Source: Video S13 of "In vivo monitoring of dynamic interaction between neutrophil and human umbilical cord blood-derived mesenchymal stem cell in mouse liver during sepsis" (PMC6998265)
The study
The authors inject human umbilical cord blood-derived mesenchymal stem cells (hUCB-MSCs) into a mouse tail vein, with or without later lipopolysaccharide (LPS) to induce sepsis, and film the liver of living, anaesthetised mice by two-photon microscopy.

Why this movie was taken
It is the condition without LPS ("physiological"), in a CX3CR1-GFP+/- mouse given hUCB-MSCs. Green is GFP in CX3CR1+ cells, which the paper calls resident hepatic stellate cells (HSCs). Red is CellTracker CMTPX, loaded into the hUCB-MSCs before injection. Blue is probably second harmonic signal from collagen, as in a related figure; the whitish spots are not explained. Single panel, close-up. Methods give stacks at 1 µm steps over 40 µm, every 60 s, about 30 h after cell injection. Printed clock 00:00:00 to 00:51:00 (51 min). Scale bar 20 µm.

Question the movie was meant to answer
Without LPS, how do the green cells behave over time, and how do they relate to the red-labelled material?

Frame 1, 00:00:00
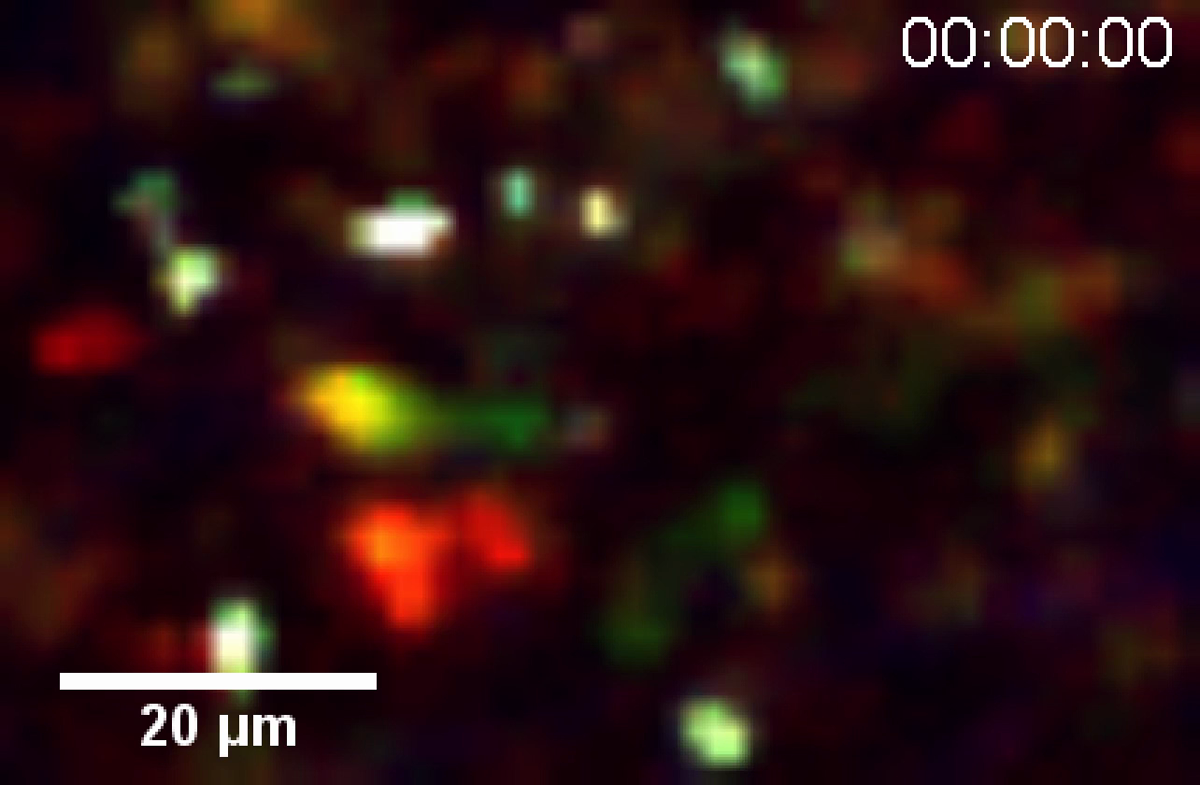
The sinusoids of the liver are narrow capillaries running between plates of hepatocytes, and stellate cells wrap them from the space of Disse, sending thin processes along the wall. The paper calls the CX3CR1-GFP cells stellate cells. In another CX3CR1-GFP liver study, most GFP+ cells, both the branched stationary ones and the rounded ones moving in vessels, carried monocyte and macrophage markers (PMC10945343), so shape and movement will help test that identity. Intravenously injected MSCs are large; in other mice, living ones were recovered only from the lungs, while their label reached the liver within a day, probably as debris (PMC3458305). Without LPS, the movie asks whether GFP+ cells stay put, probe their surroundings or engage this material.

About 30 h after injection, one GFP+ cell is stretched over roughly 16 µm, with a thick end and a thinner, dimmer extension. CMTPX and GFP coincide in the thick end, so the cell may already have taken up MSC-derived material, though a fragment lying above or below it would look similar. Autofluorescence is less likely, because the compact granules elsewhere, which probably are autofluorescent, are bright in all channels and this spot is not. A few micrometres away lies a two-lobed CMTPX-rich piece about 11 µm across, with a smaller one about 7 µm long farther off; both are small for intact MSCs and are probably fragments or parts of cells. A second, fainter GFP+ cell lies curved nearby. One frame cannot show whether anything is moving.

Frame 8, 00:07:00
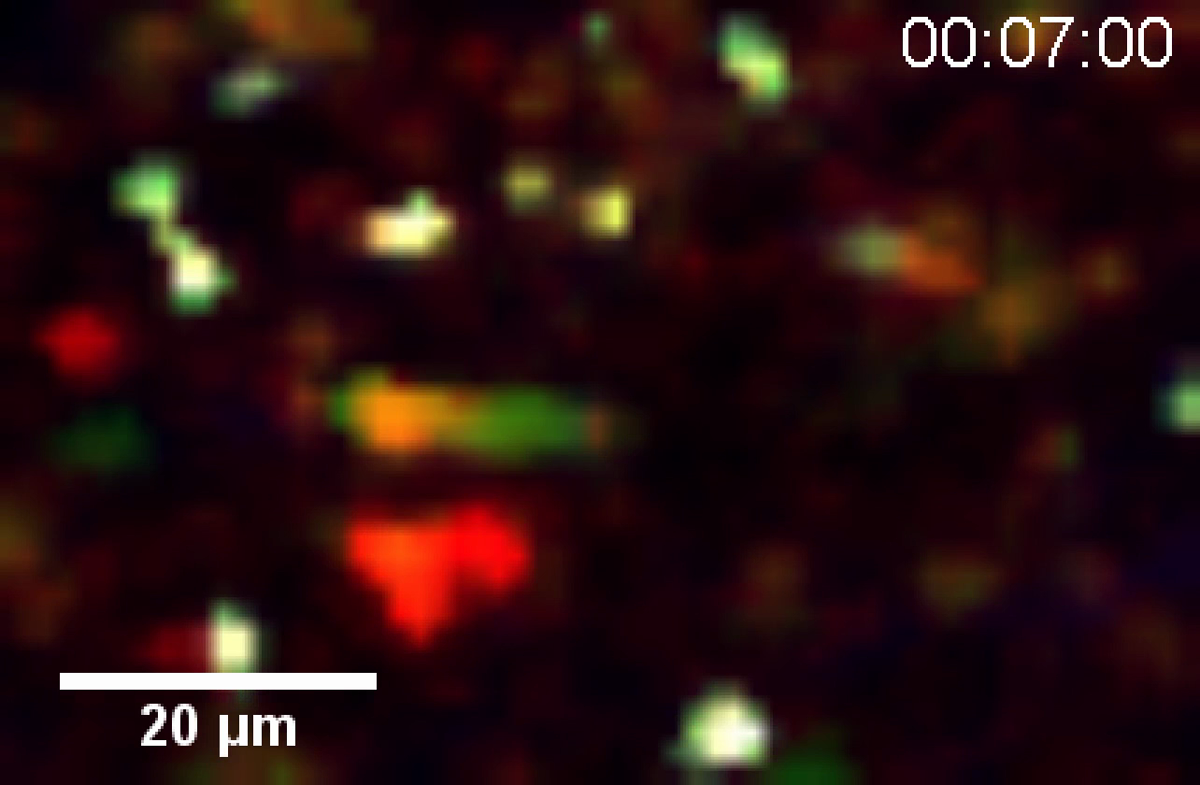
The main GFP+ cell is actively moving and carrying CMTPX-labelled material with it. In the first two minutes its thick end draws in and the overlapping CMTPX signal shifts about 5 µm toward the thin extension. By minute 4 a GFP+ lobe projects beyond the CMTPX on the opposite side, and by minute 7 the load has slid back nearly 3 µm. The neighbouring MSC-derived pieces move less than 1 µm, so tissue drift cannot explain this. The shared movement favours cargo inside or attached to the cell over a fragment at another depth. Actomyosin contraction and actin-driven protrusion probably power the shape changes.

The fainter GFP+ cell gathers its curved body into a compact oval by minute 1 and leaves, moving about 5 µm per minute toward the edge of the field, where only a trace remains at minute 3. Stepwise travel at this speed is crawling rather than carriage by blood. At minute 7 a GFP+ cell noses in over the same edge, about 10 µm from where that trace was lost, and may be the same cell returning. A third, very faint GFP+ profile shows on and off from minute 3 about 7 µm from the smaller MSC-derived piece. Such mobility fits a patrolling monocyte or other phagocyte better than a stellate cell anchored to the sinusoid wall.

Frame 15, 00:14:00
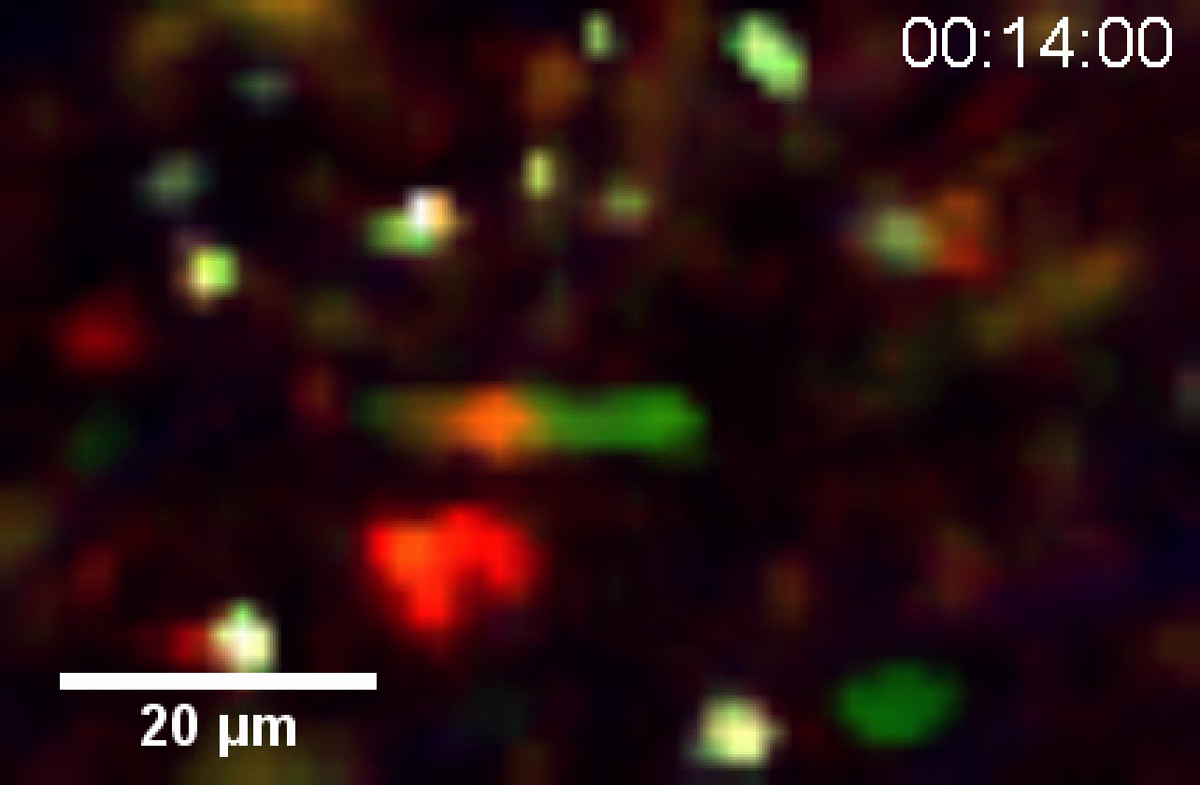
The cargo-carrying GFP+ cell has changed from shuffling back and forth to directed crawling, and its thin extension is now the front. That tip draws back briefly, then advances about 7 µm between minutes 8 and 13 and pauses. The GFP+ lobe at the opposite end extends until about minute 10, then dims and shrinks, so the cell stretches to over 20 µm before its rear begins to follow. Some granules fade too, so a slight focus shift may add to the dimming.

The CMTPX load barely moves until minute 9, then travels about 6 µm with the cell. This again favours internalised or attached cargo. Actin polymerisation probably pushes the front while myosin pulls the load and rear after it. The straight, narrow shape suggests crawling within a sinusoid.

The second GFP+ cell, without visible CMTPX, comes fully into view from the edge and slows by about minute 12. Neither cell touches the stationary MSC-derived pieces. Such mobility further weakens the stellate identity.

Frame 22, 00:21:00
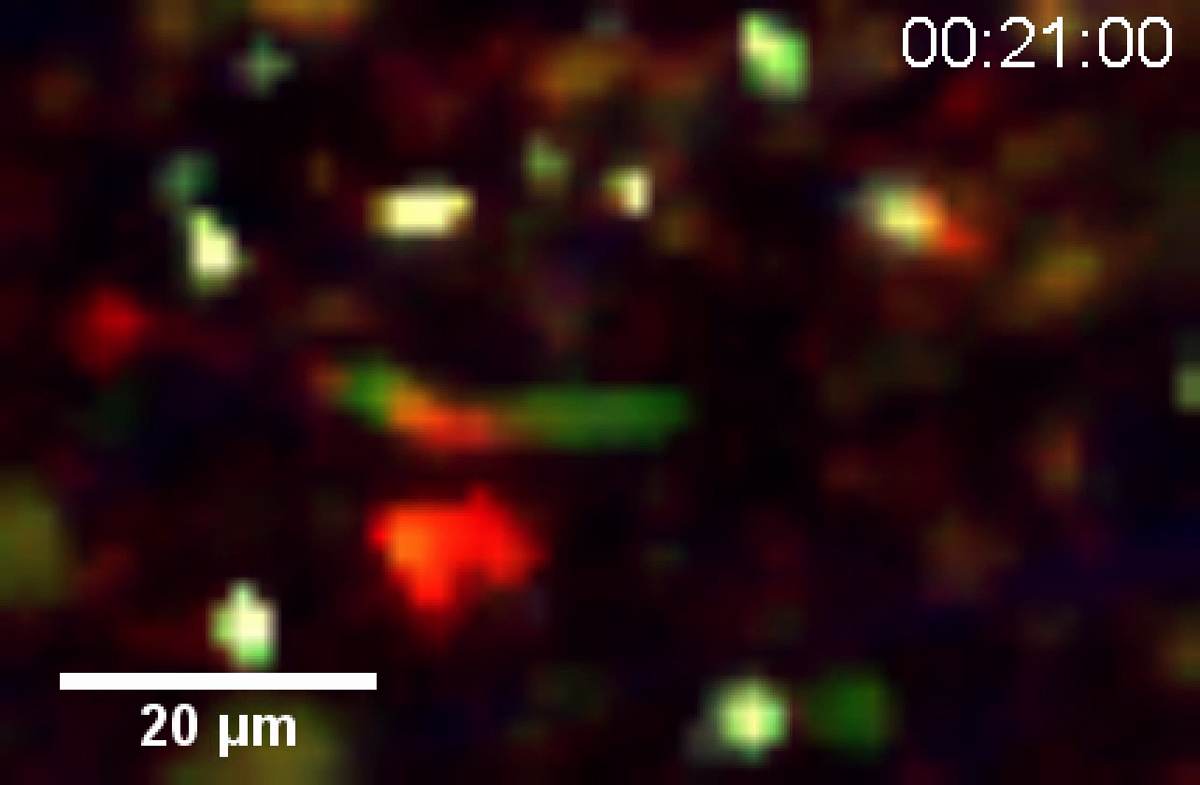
The cargo-carrying GFP+ cell stops crawling and then begins to reverse. Its former front holds almost still, and the opposite end stays thin and dim, faintest around minute 18. That end fills out again by minute 20, and at minute 21 a brighter GFP+ lobe bends away from the cell's axis while the old front draws back about 2 µm. The directed crawling noted earlier was therefore brief, and polarity can switch ends, as in a cell scanning its surroundings. The bend probably follows a curve or branch of the sinusoid. GFP in the rest of this cell and in the faint third cell drops at the same minute, so a slight depth shift may exaggerate the change.

The CMTPX load stays compact until minute 20, then within a minute stretches to twice its length and shifts about 4 µm toward the new lobe, suggesting soft cargo or several vesicles drawn along by cytoplasmic flow or contraction.

The second GFP+ cell edges onward until minute 15, then backs up about 4 µm by minute 18 and stalls beside an autofluorescent granule, looking smaller and dimmer, perhaps partly leaving focus. The large MSC-derived piece stays put and uncontacted, so nearby CMTPX material alone does not visibly attract these cells.

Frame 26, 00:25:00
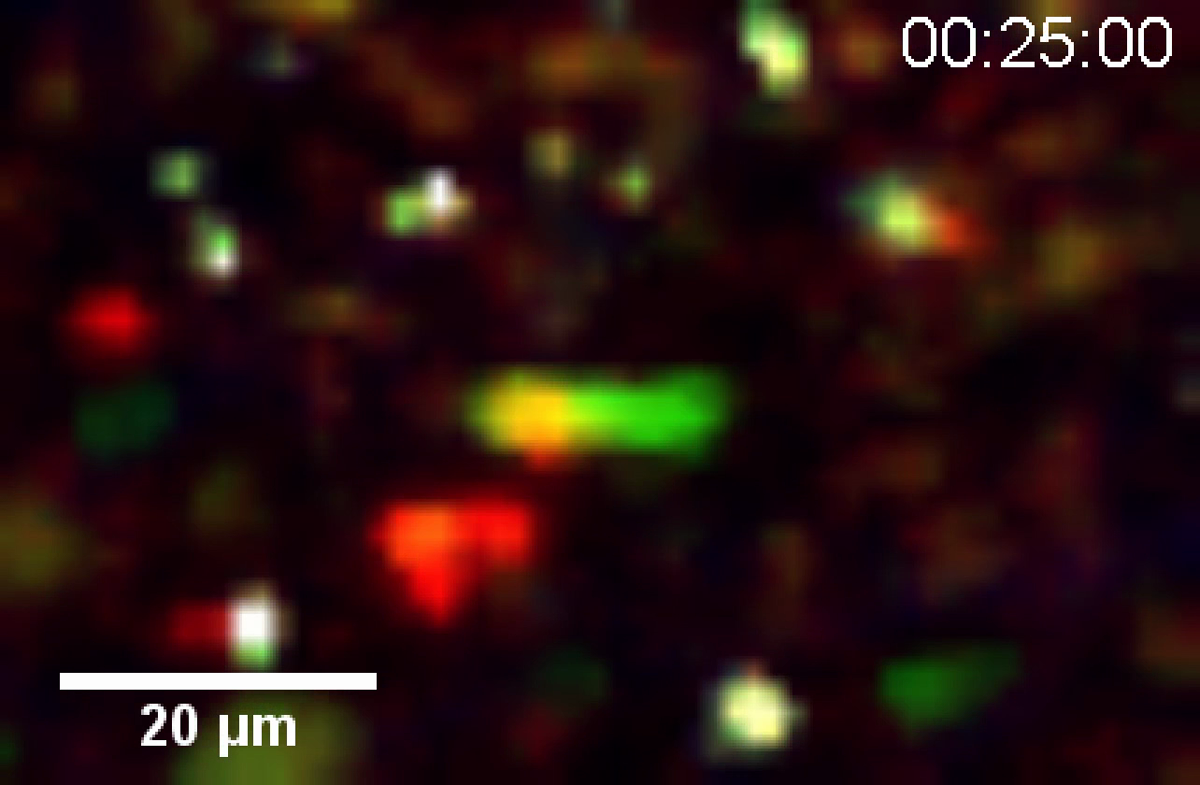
The cargo-carrying GFP+ cell abandons its reversal and contracts back toward its earlier front. The bent lobe brightens at minute 22 but is gone a minute later, leaving a faint, straight tail. The reversal in my last note was therefore only a brief probe. The tail then pulls in, leaving the rear about 7–8 µm ahead of its minute-21 position while the front gains only about 3 µm, so the cell shortens from about 22 to 16–17 µm. This fits myosin-driven rear retraction more than front-led crawling.

The stretched CMTPX load becomes compact and jumps about 4 µm between minutes 22 and 23, then creeps onward at the rear of the cell. GFP brightens around it, probably because the shortened cell is thicker, though a focus shift may contribute, since the third GFP+ cell also brightens. Their closer overlap supports internalised cargo without proving it.

The second GFP+ cell leaves its granule, moves about 5–6 µm and tapers by minute 25, so its stall was temporary. The large MSC-derived piece still draws no visible contact. The faint third GFP+ profile, seen on and off near the smaller piece since minute 3, is clearer at minute 25, so it is a cell staying in one area rather than a new arrival.

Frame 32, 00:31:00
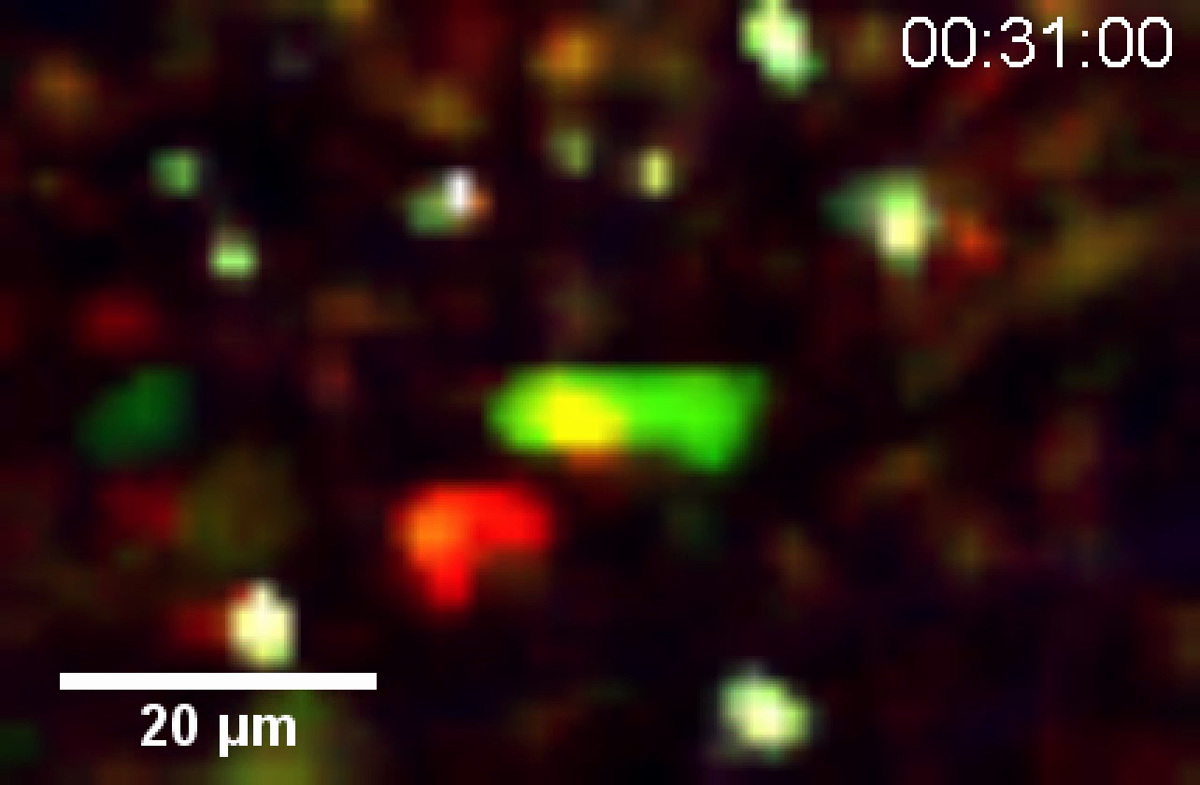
The cargo-carrying GFP+ cell settles into a near-pause and rebuilds its front. It stays about 17 µm long and gains roughly 2 µm, about half of which is tissue drift, because the large MSC-derived piece and several granules shift about 1 µm the same way. The front broadens and forms a small side lobe, probably from actin-driven probing of the vessel wall. The CMTPX load moves slightly forward within the cell and GFP brightens around it. Retained cargo surrounded by cytoplasm fits internalisation, although a focus change could also raise the overlap.

The second GFP+ cell speeds up from about 2–3 to 6 µm per minute, reaches the edge by minute 28 and is gone by minute 30. This looks like crawling rather than carriage by blood, so neighbouring GFP+ cells are in different motility states.

The faint third GFP+ cell persists and becomes a clear body about 7 µm long. From minute 28 a dim CMTPX+ piece emerges on its far side, opposite the smaller piece already known, which dims. The third cell therefore sits between two pieces and overlaps neither. Its own brightening, the new piece and the fading old one together suggest a slow change in depth rather than uptake or arrival of fresh material.

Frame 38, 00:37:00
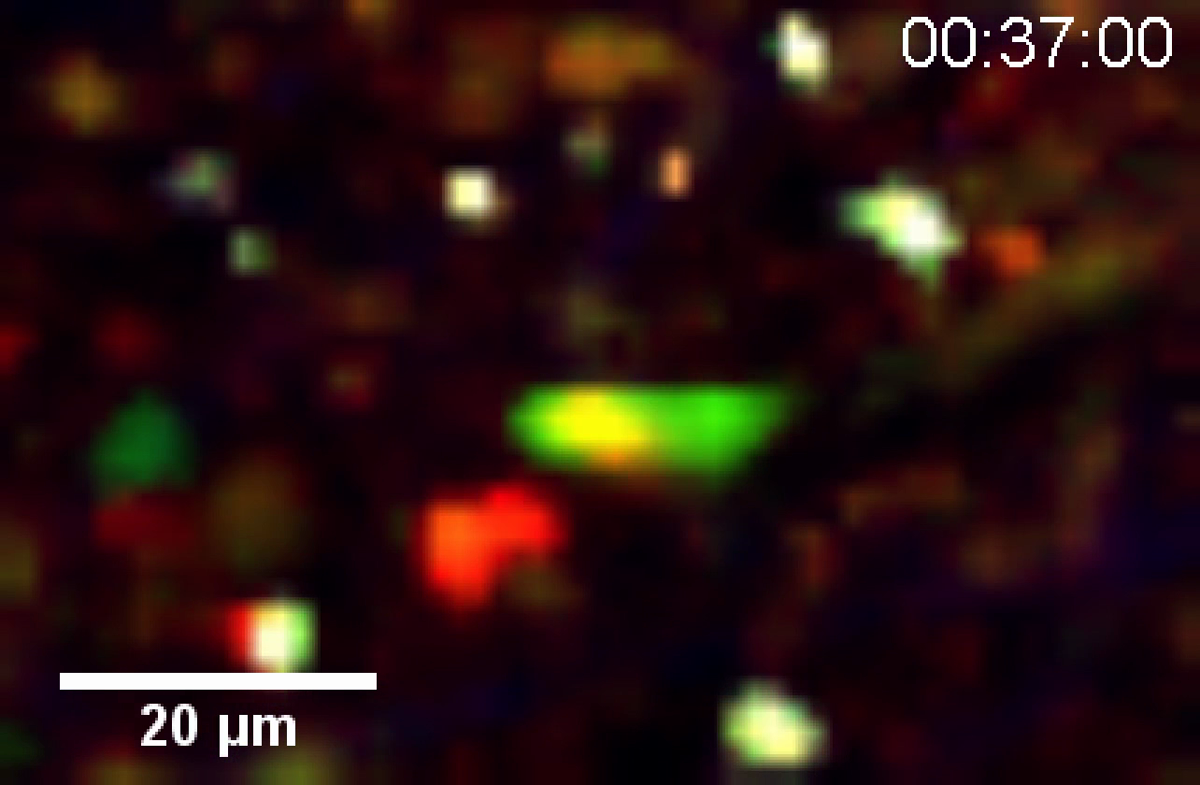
The cargo-carrying GFP+ cell has parked but keeps probing. Over these six minutes its body moves only about as far as the large MSC-derived piece and the granules, roughly 1 µm, so this is mostly tissue drift rather than crawling. The broad front of the last note sends out a dim, narrow tip that gains about 3 µm by minute 34, then withdraws by minute 36, leaving a tapered front. Actin probably built a short protrusion that failed to pull the body after it, either for lack of firm adhesion or because no polarity signal held it.

The CMTPX load stays in the rear half throughout this probe, as expected for cargo in the cell body. The large piece lies only 1–2 µm from the cell in this view, yet no process turns toward it.

The third GFP+ cell changes from elongated to roughly triangular and comes to abut the second dim CMTPX+ piece, the one that emerged on its far side; the original smaller piece remains, fading, several micrometres away on the opposite side. The signals of the cell and the piece it abuts stay separate, so this may be contact or neighbours at different depths, but not demonstrated uptake.

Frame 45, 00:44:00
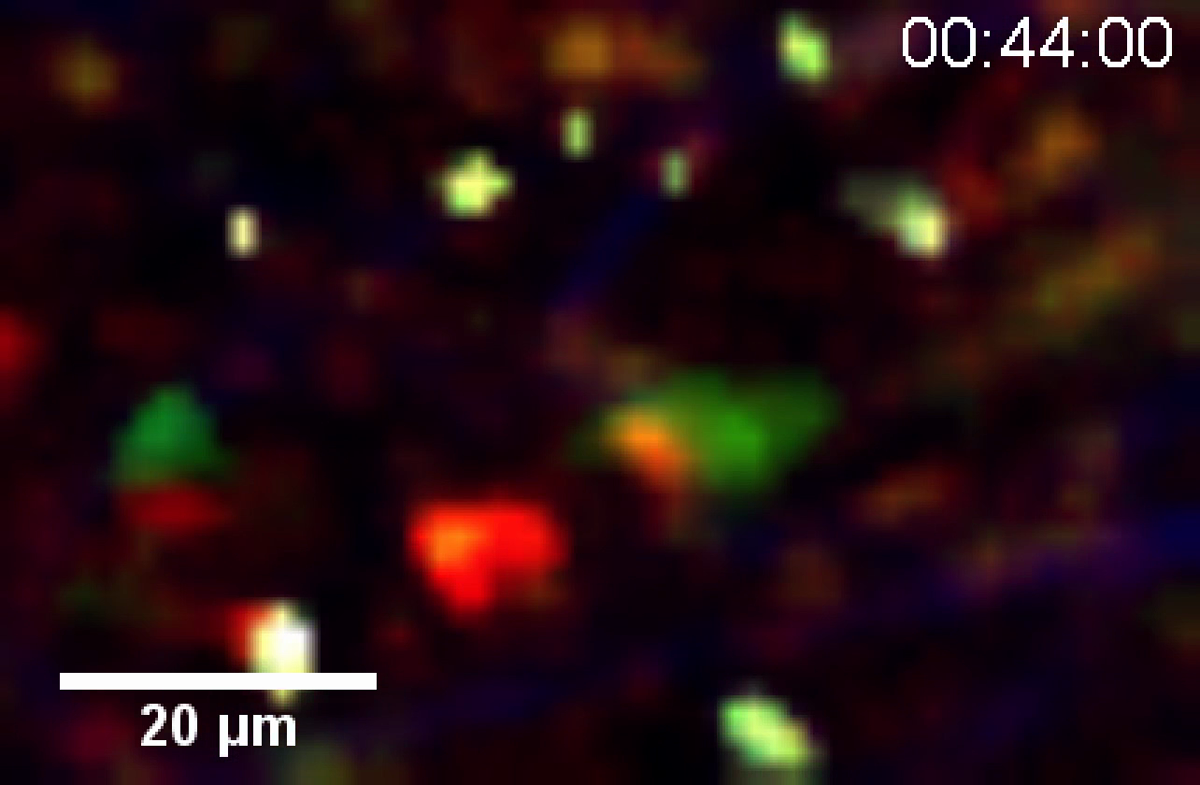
The cargo-carrying GFP+ cell ends its pause by pulling its rear forward. The rear hardly moves until minute 43, then advances about 4 µm in the next minute, while the front ends only 2–3 µm ahead of its minute-37 position. The large MSC-derived piece stays put, so this is not drift. The body also widens from about 6 to 7–8 µm, as expected if actomyosin contraction releases rear adhesions and pushes cytoplasm forward.

GFP in this cell fades by more than half between minutes 39 and 43. The third GFP+ cell does not fade, but collagen fibres become clearer, so a change in depth probably explains much of the dimming. CMTPX persists and still travels with the cell, but by minute 44 it is stretched along the rear flank and partly outside visible GFP. Earlier overlap therefore supported internalisation less than I suggested: cargo in a thin, dim rear or stuck to the surface fits equally well.

The third GFP+ cell keeps its place against the dim CMTPX+ piece, and at minutes 41–43 a thin GFP+ strand runs from its body along the side of that piece, reaching about 9 µm before it is lost at minute 44. This may be a process probing around the material, the closest sign of engagement so far, but the strand is faint and brief, and no CMTPX enters the cell.

